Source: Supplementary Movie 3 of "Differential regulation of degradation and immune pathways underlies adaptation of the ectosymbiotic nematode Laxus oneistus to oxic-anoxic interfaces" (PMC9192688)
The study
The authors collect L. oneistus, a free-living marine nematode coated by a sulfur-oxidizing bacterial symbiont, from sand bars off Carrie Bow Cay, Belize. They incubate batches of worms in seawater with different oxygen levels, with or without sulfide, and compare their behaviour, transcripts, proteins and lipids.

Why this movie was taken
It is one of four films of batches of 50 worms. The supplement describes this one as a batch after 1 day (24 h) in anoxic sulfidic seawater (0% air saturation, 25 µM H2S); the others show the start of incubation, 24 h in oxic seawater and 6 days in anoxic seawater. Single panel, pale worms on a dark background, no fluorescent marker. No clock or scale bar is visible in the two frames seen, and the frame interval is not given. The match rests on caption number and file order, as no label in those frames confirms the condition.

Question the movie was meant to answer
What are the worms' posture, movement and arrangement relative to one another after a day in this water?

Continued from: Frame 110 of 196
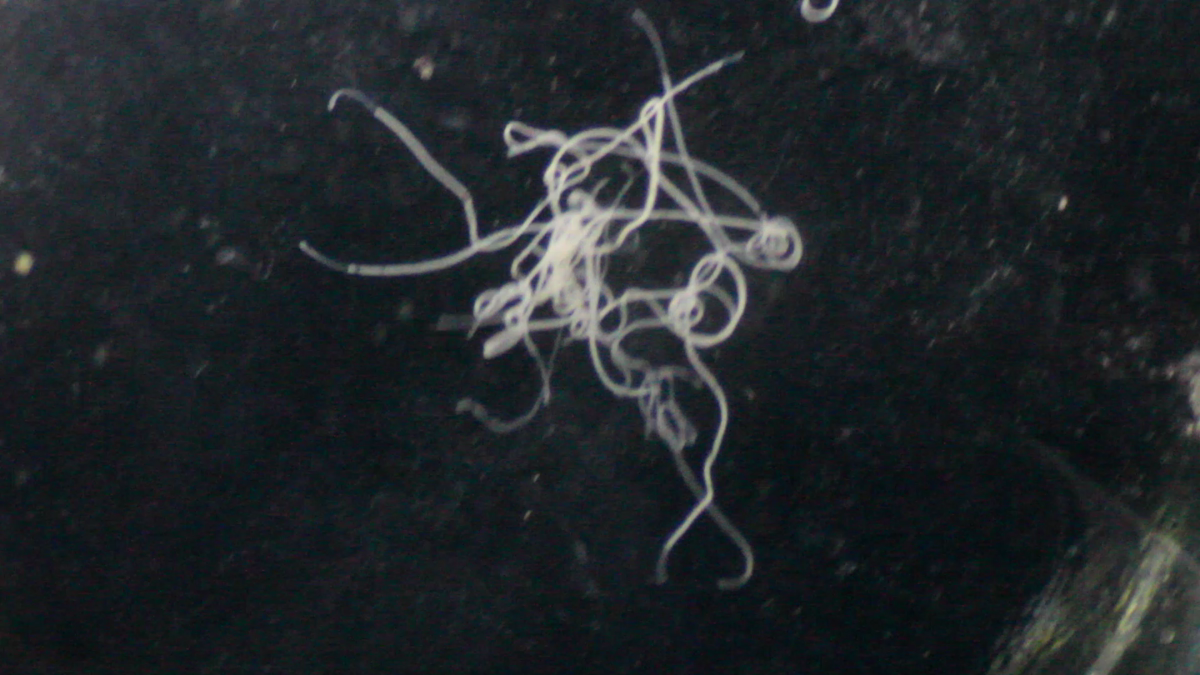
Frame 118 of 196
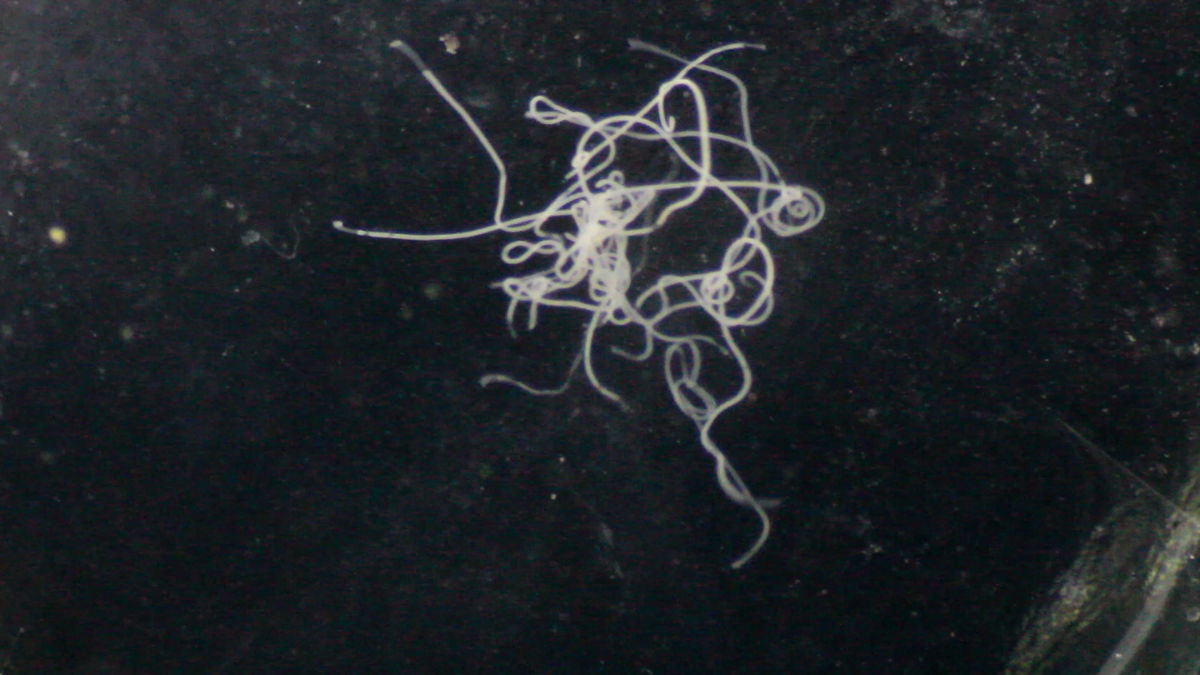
Two worms at the bottom of the group now appear to entwine, the clearest sign so far that the knot can grow by the worms' own movement. The end swinging inward at the last note meets its neighbour, their bodies enclose a narrow gap, and then they cross repeatedly, with one tip emerging on the opposite side. Coordinated bending probably drives this wrap, with friction or mucus perhaps holding it. Attraction is not shown, and crossings at different depths could exaggerate the twist.

Contact is loosening just above them, where a body that ran into the stacked loops frees its end and lets it hang clear. The lower-flank folds open into rounder loops as the long free end there withdraws or turns out of focus.

Relative to the debris, the longest-reaching worm unhooks its tip and extends it, while one crossed upper worm bends its front sharply sideways. The far coils persist, so joining and release occur side by side without dispersal.

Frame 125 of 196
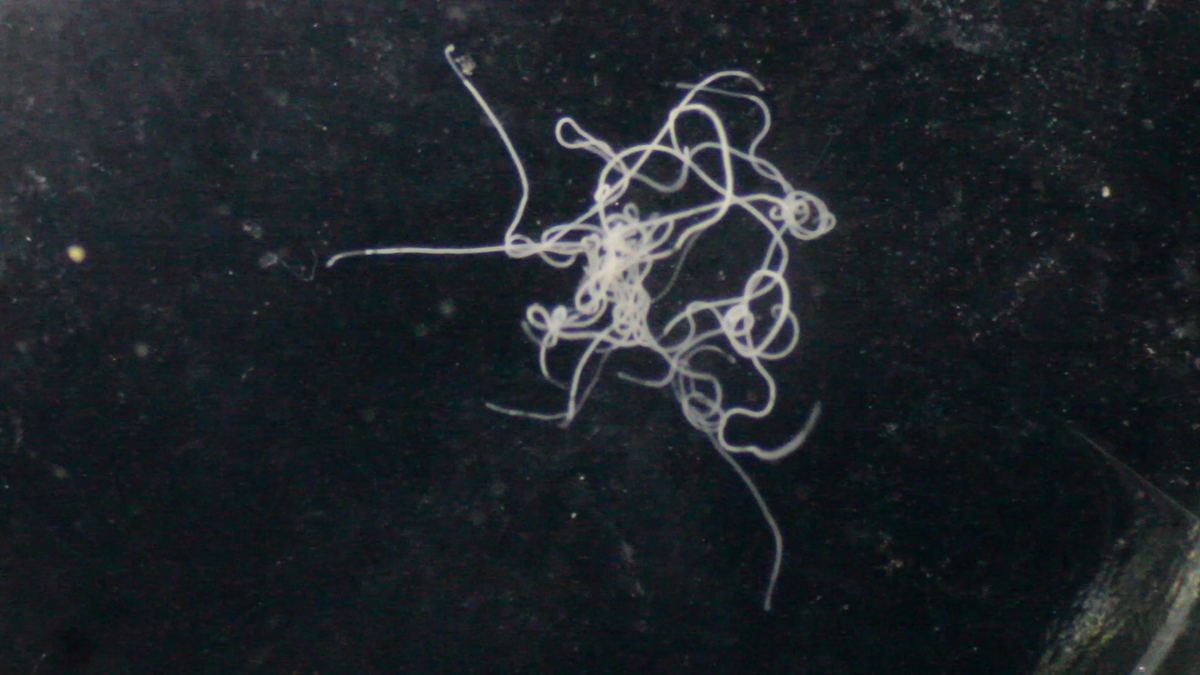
The entwined pair at the bottom comes apart again, so that wrap was a brief contact rather than lasting growth of the knot. One partner draws its end out of the crossings, slowly at first, then bends sharply and sweeps it away, while the other hangs free in a smooth curve. Separation this clean argues against strong gluing by mucus there; active bending probably slid the bodies past each other.

Contacts form elsewhere. Below the core, one end swings across until it meets the straightening thin end beside it, and a flank loop shifts onto the base of the two outstretched worms, perhaps pushed by its own bending or by neighbours.

The longest-reaching worm carries its translucent, probably anterior, tip to a debris clump and hooks it there, so contact is not limited to other worms. One upper worm pulls its tip back into a wavy bend. The upper far coil loosens slightly, suggesting that even the stable coils are adjustable postures.

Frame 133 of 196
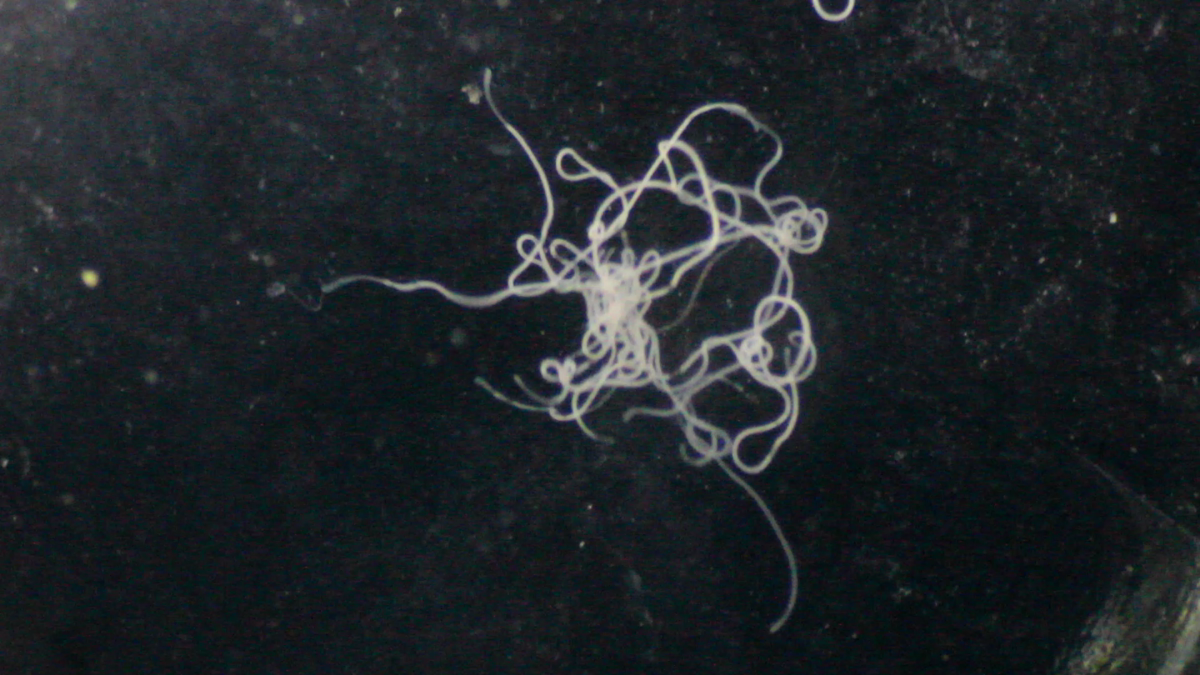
The worms keep making and breaking contacts, and one now shows coordinated bending along its whole free length. Relative to the debris, the straight outstretched worm sags near the cluster and then becomes wavy, while its translucent tip gains little distance. Such a wave probably needs alternating dorsal and ventral contraction, although too few bends appear to tell which way it travels.

The longest-reaching worm unhooks from the debris clump and passes its tip to the other side, leaving the clump in place, so mucus did not hold it firmly there.

The worm that swept away from the bottom pair raises its end steadily and folds into a narrow loop, its tip reaching the lower far coil. Leaving one neighbour therefore does not mean leaving the group. Above the core, a wavy end blurs in a brief flick, then gathers beside neighbouring bodies, while below it the paired ends slide past each other. The solitary worm's loop re-enters view mostly through shared drift, apparently still curved.

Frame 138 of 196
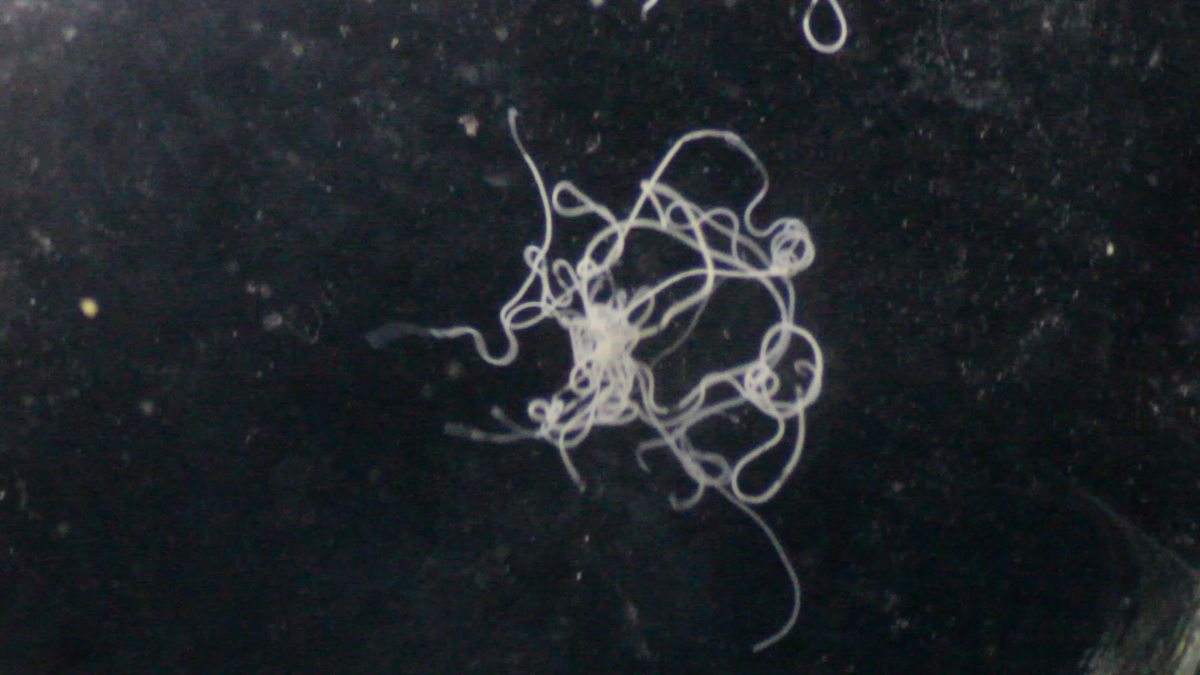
The worms can draw themselves in by deepening bends, and one outstretched flank worm does this steadily. Relative to the debris, the sag near its base grows into a tight U as its translucent, probably anterior, tip retreats toward the cluster. Muscle shortening along the inside of the U probably takes up length. The U also shifts toward the core, but the whole free part retracts with it, so I still cannot tell whether a wave travels along the body. Its broad, faint tip is mainly smeared by motion shared with the debris, like the lower-flank tips, so it says little about posture.

Other ends act independently: two lower-flank tips slide outward, the longest-reaching worm swings away from the debris clump, and thin ends below the core hook or uncurl. The long trailing end bends its tip further inward. The upper far coil rounds up again, reversing its earlier loosening, which supports an adjustable posture.

The core moves slightly toward the outstretched flank, perhaps tugged through shared contacts. The solitary worm stays looped, re-entering view through drift, but its tail end, hooked when last seen, now points almost straight: it unbent while out of sight.

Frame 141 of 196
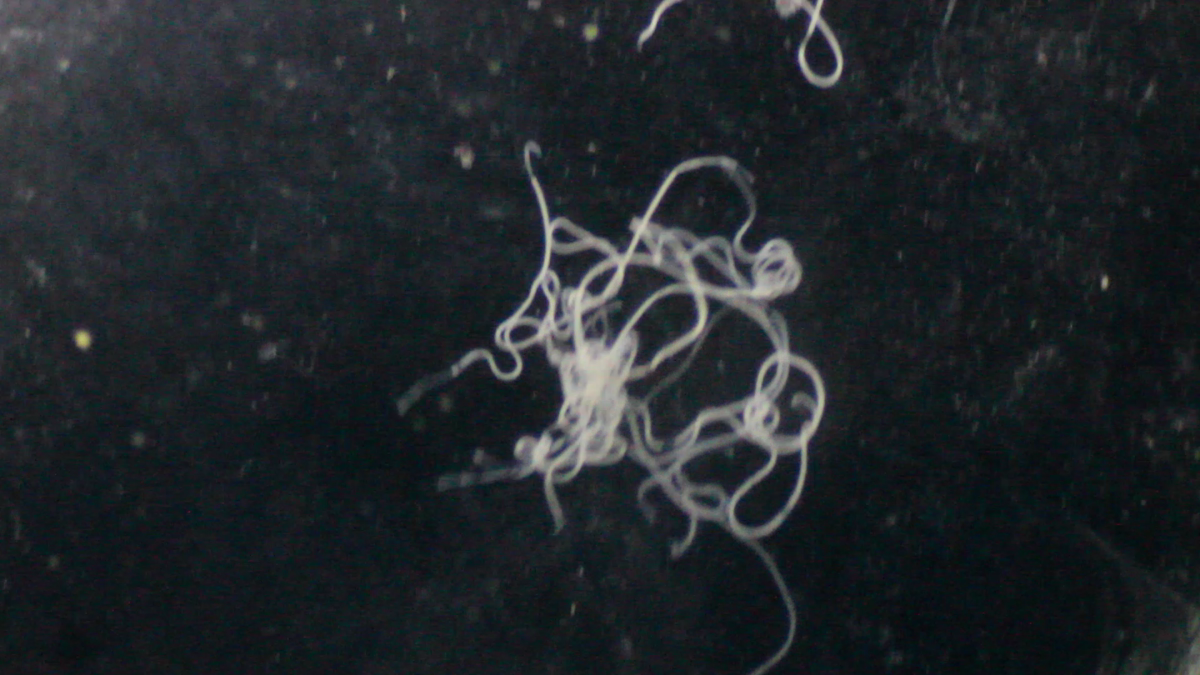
The outstretched flank worm keeps pulling in while turning its front end, so retraction and steering run together. Relative to the debris, its tight U moves a little farther toward the core as the translucent, probably anterior, tip swings downward and inward, from nearly level to slanting toward the lower flank. The tip sweeps faster than the U behind it, so muscles nearer the head probably aim it while shortening on the inside of the U takes up length.

The longest-reaching worm curls its tip into a small hook while the body behind stays almost straight, another case of separate front-end control. Beneath the core, one curled end opens to point away from the group, and the lower-flank bodies and free ends shift slightly outward and downward together, perhaps tugged through shared contacts.

The core and lower far coil hold; shared motion probably explains most of the core's lost detail. The solitary worm's loop persists but is smaller than before it left view, and the thinly coated patch that lay at the bottom of the loop now sits just below its crossing. The worm has therefore fed its front part forward through its own loop while out of sight.

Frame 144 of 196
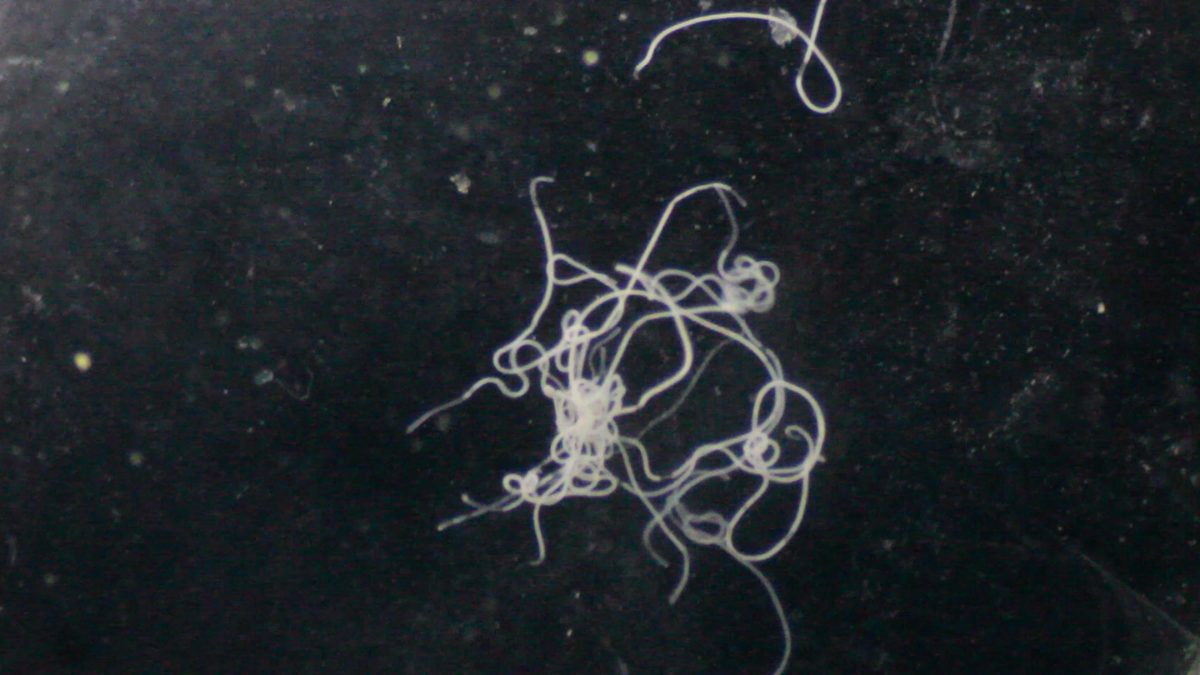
The worms change little over these few frames, but as the shared motion eases the knot's build becomes clear. Its core resolves into many narrow folds and rounded turns packed against one another, rather than a fused mass, so bending and crossing bodies could hold much of it together, with mucus possibly adding grip.

Relative to the debris, the upper far coil shifts modestly toward the core. It looks more lobed, though the clearer view may exaggerate any loosening, and a tug through shared contacts could explain the shift. The longest-reaching worm opens its hook so that the tip points sideways, a thin end below the lower flank swings slightly outward, and another beneath the core hangs lower.

The outstretched worm keeps its bend and draws in only slightly, so its retraction is slowing. The solitary worm holds its loop, with its tail end still unhooked and a coated length of body running on past the crossing toward its unseen head.

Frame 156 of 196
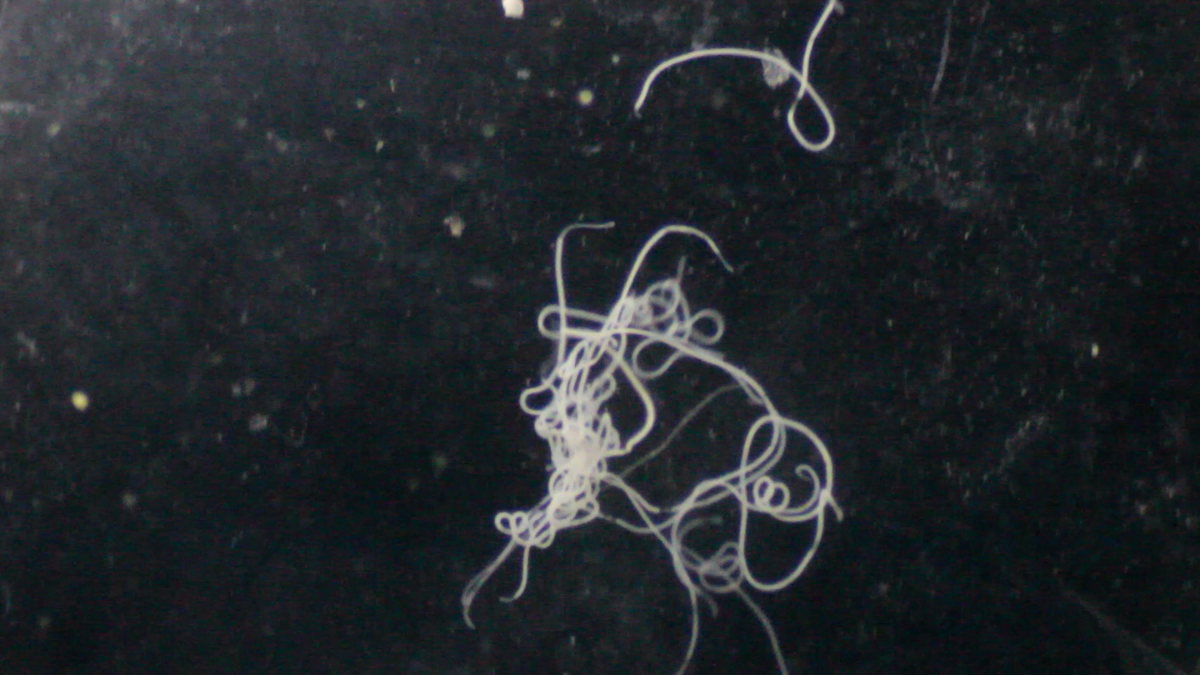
The worms are drawing the upper part of the group into a tighter bundle, the strongest inward gathering so far. Relative to the debris, the upper far coil travels about ten body widths toward the core while its compact turns open into separate loops, so it both relocates and reshapes. Shortening of its own body by bending, or pulling by entangled neighbours, could bring it in; the frames do not separate these.

The outstretched flank worm completes its retraction after its brief slowing: its translucent, probably anterior, end lifts, folds back and disappears among the loops beside the core. Above the core, once-spread loops line up in an elongated stack.

Other worms still reach out. The longest-reaching worm straightens its body upright, leans toward its neighbour and extends its tip sideways, while the lower-flank ends swing downward. The lower far loops largely hold, and the solitary worm keeps its posture, so gathering remains local.

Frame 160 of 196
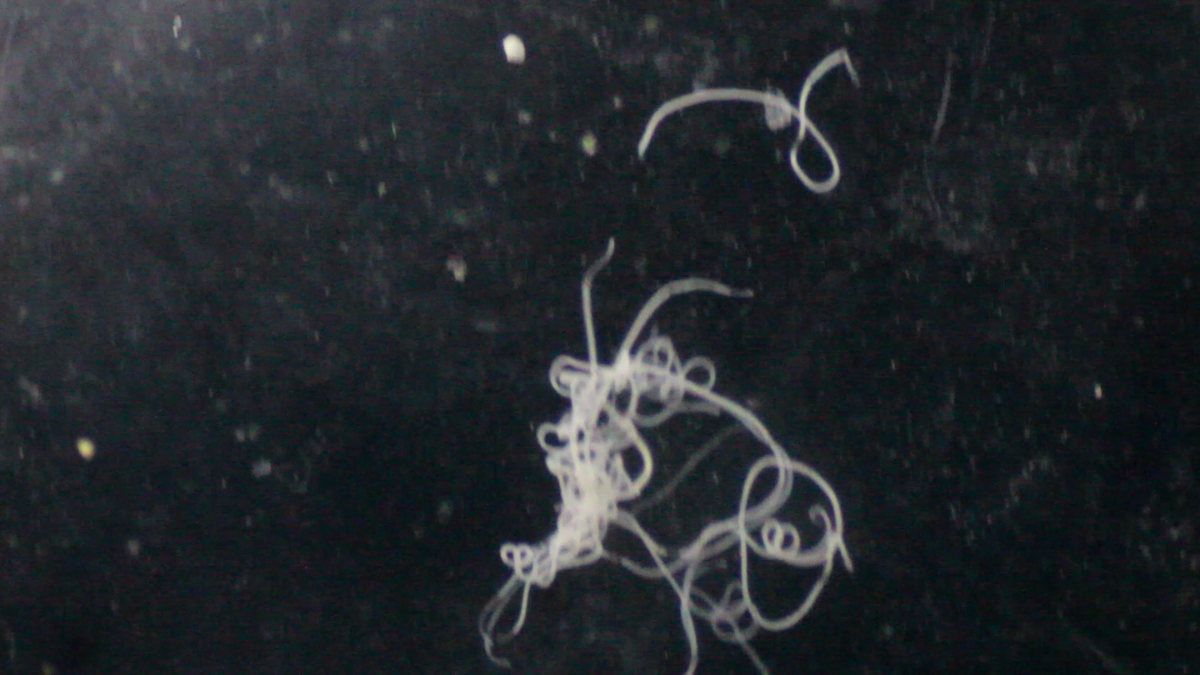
The worms keep compacting the upper bundle, but more slowly. Measured against the debris, the uppermost loop beside the bundle settles toward the core, while the relocated far coil edges inward, so the stack between them shortens. Bending within these bodies probably takes up the slack, although pulls through shared contacts would look similar. The core's smoother, merged look is mostly smearing from motion shared with the debris and does not show tighter packing.

The two long free worms open their bends together. One lifts its sideways-pointing tip upright while its body leans inward, and its neighbour raises its drooping translucent, probably anterior, tip and reaches outward as its arch flattens. Each changes steadily, as expected if muscle tension eases on the inside of the bend and rises on the opposite side.

At the lower flank, one thin end swings beneath the group toward its neighbour. The lower far loops move only slightly. The solitary worm holds its posture, and the front that slid past its own body comes into view through drift, its translucent, probably anterior, end hooked over.

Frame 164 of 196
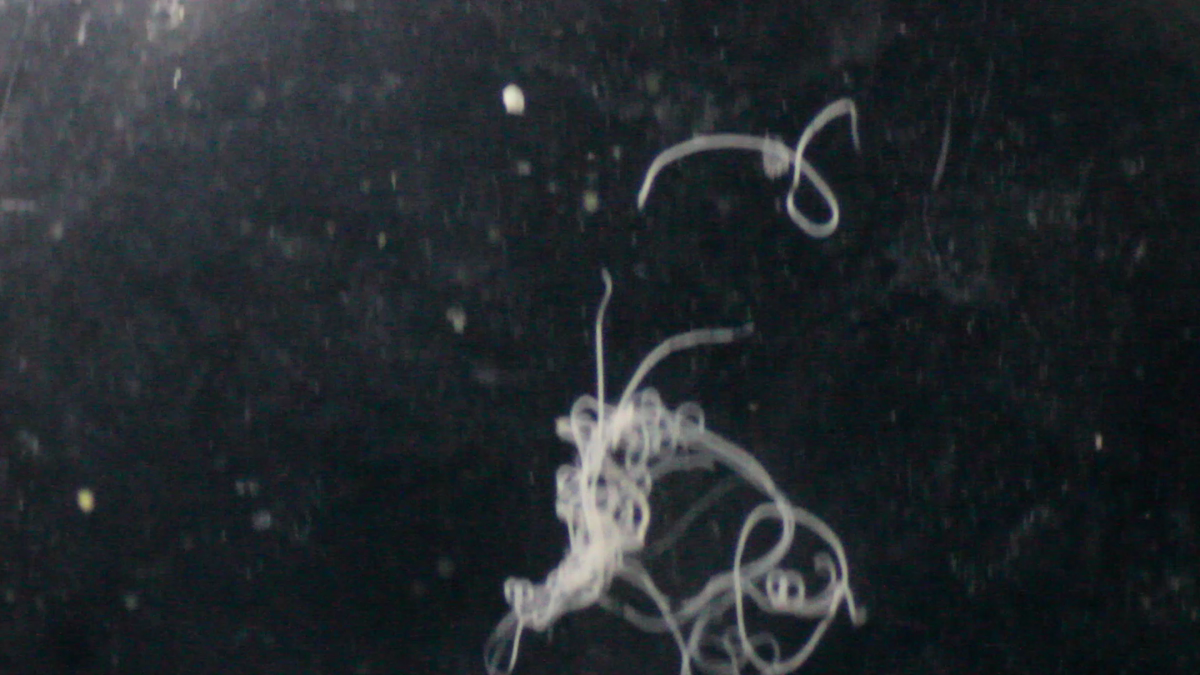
The worms keep gathering locally while two front ends reach farther out. Measured against the debris, small loops bulging from the free side of the core draw inward over successive frames, and the coiled lower flank rises slightly toward it, so the bundle becomes narrower and a little shorter. Bending within these bodies probably takes up the slack, though tugs from entangled neighbours could do the same. The final smearing is mainly shared motion, not tighter packing.

The longest-reaching worm straightens from a lean to nearly upright and pushes its tip outward, keeping a gentle S in the translucent, probably anterior, part. Its neighbour continues to flatten its arch and raise its tip, consistent with changing tension on opposite sides of the body wall.

On the far side, one tip pokes slightly farther out while the small paired coil beside it holds. The solitary worm turns its hooked translucent, probably anterior, end slightly farther down, though smearing exaggerates this, and otherwise keeps its loop and still tail.

